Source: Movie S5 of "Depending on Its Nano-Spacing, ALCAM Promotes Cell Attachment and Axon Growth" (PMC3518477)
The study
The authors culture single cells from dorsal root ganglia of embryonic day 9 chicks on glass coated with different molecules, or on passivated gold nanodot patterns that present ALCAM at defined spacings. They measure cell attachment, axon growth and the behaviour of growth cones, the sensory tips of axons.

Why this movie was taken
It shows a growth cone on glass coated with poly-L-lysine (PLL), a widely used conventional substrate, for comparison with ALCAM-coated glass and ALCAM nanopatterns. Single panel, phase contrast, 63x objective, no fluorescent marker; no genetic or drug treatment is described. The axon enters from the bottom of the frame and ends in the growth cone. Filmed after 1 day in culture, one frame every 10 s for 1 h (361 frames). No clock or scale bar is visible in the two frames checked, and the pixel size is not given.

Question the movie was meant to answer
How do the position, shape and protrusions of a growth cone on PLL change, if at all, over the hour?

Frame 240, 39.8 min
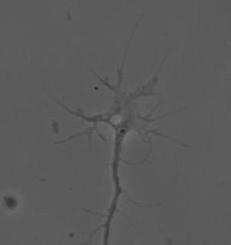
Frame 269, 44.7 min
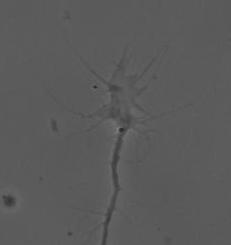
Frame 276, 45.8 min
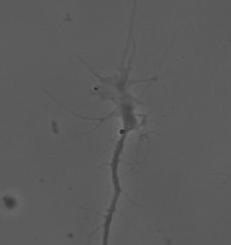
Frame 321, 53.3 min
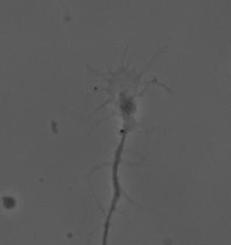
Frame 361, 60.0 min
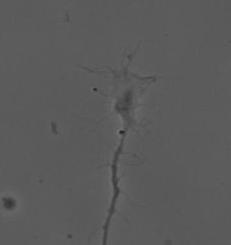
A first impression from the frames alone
Axon consolidation stops at the particle for about 20 min while the core moves back and forth beyond it. Seen: from about 41 min the smooth dark shaft ends at the dark particle and still does at 60 min. The core sits beyond it, moves away, slips back by 55.5 min and pushes forward again. The neck between them narrows at 50.8-51.3 min, then turns pale and broad. Before 17 min, ground taken by the core became shaft within minutes, so advance and consolidation look uncoupled here. Inference: the particle may locally hold membrane or cortex, or the core may lack the adhesion needed for microtubules to bundle behind it. The match between the shaft's end and the particle could also be chance, as this is one cell and one particle.

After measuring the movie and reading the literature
Axon shaft does not stop at the particle
In one filmed nerve fibre the narrow shaft seems to end at a speck on the glass, but measurement shows its narrow part passing the speck, slipping back and going out again with the bulky growing tip; whether the speck slowed it at all cannot be told from one cell and one speck.

What cannot be tested comes first: there is one cell, one particle, one passage and no label for microtubules or membrane, so no cause can be assigned.

A growing axon leaves shaft behind it when the rear of the growth cone narrows into a neck. The first reader saw this stop at a dark particle from about 41 to 60 min while the dense core shuttled beyond, and suggested that the particle holds the membrane or that the core lacks adhesion.

The particle is fixed to the glass, and the movie is sound after drift correction apart from one corrupted frame. The shuttling is real: the core's centroid goes from 15 to 30 px beyond the particle, slips to 19 px by 55.8 min, and returns to about 30 px. The neck narrows and rewidens as described.

The stop fails when the shaft is defined by width. By the paper's own neck rule, twice the axon width, the neck crosses the particle near 43 min, reaches 19 px beyond at 51-52.5 min, falls back to 7-8 px and goes out to 16 px. A darkness threshold agrees, and enlarged frames show the stalk. This meets the first reader's own refuting condition. What ends at the particle is dark contrast; the neck beyond is paler than mature shaft.

Three results favour the particle. A 6-8 min halt within a few pixels of it is possible but lies in interpolated rows. The shaft just behind it thinned from 7 to 3 px. In S1 a swelling persisted about 13 px beyond a row of beads.

Other results count against it. The longest stationary spell, almost 15 min from 17 min, was about 20 px short of the particle, although the core's front may already have touched it. The shaft just behind the particle slid 6-7 px sideways. In 2 of 4 other movies (S2, S4) the neck halted or crept with nothing at it; S3 is unclear and S1 ambiguous. These are other substrates, so they show only that a particle is not required for a halt.

The paper plots pauses and retractions of the neck for ten PLL axons (Fig. S3) and one PLL track (Fig. 5A), without mentioning a particle in the passages read. The nearest known work, PMC5544698, describes bulk forward and backward motion in chick sensory axons. Engorgement and consolidation are textbook steps. What remains new is a coincidence in one cell; stop-and-go growth beside a landmark is the most economical account, as an inference.

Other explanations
1. Particle holds membrane or cortex and stops shaft formation (first reader). About 10%. For: darkness step at the particle; possible 6-8 min halt; S1 swelling beyond beads (ambiguous, at filopodium bases). Against: the width boundary passes it; slowing predates it; the shaft moves sideways beside it.
2. Contact with the particle slowed the CORE at 17-35 min. About 15%. For: the core's front or a strand reached the particle during the long spell near -20 px. Against: the core also split to the left then, and 2 of 4 other movies halt without a particle. Not excluded with one particle.
3. Halo and defocus alone make a continuous shaft look interrupted. About 5% as the whole cause; a likely contributor. It cannot explain the rewidening at 54-57 min. Untested, as there is no second modality.
4. Poor adhesion of the core so microtubules do not bundle. About 5% as the specific cause; not testable without tubulin or adhesion label.

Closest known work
Nearest: PMC5544698 (opened, passages). Chick sensory and Aplysia neurons: microtubules, docked mitochondria and phase-dense material move forward in bulk with the C-domain, and some sequences retract (15 of 41 in one set, mean -30 um/h). Same: forward and backward motion of the core. Differs: labelled microtubules, physiological substrate, no fixed particle.
PMC3518477 (source, opened): same cells and PLL; neck pauses and retractions quantified; no particle.
PMC7563147 (opened, passages): review of protrusion, engorgement and consolidation, and of myosin II in neck bundling. No obstacle.
PMC11524947 (opened, passages): bulk-flow model with adhesions along the axon. No particle.
PMC3823856: not opened, abstract only.
Bead and obstacle searches gave no matching case. Left as new: only the coincidence with one particle and the local thinning behind it, in one cell.

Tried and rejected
Ridge-following width trace gave zero widths in the pale neck and left the axis at times; replaced by the largest dark run per row with median filtering. The 1.3x darkness threshold was unstable because of shaft swellings; 1.5x was kept (one brief jump at 40.5 min) and checked against the width rule. Row-based rear detection in S1 jumps onto swellings and beads, in S2 jumps once near 24 min, and in S3 follows a tilted axon, so S1 was judged by eye and S3 was not counted. I first counted S3 as a halt and S1 as clean evidence against the particle; both were withdrawn. No conversion to micrometres, as pixel size is not given.

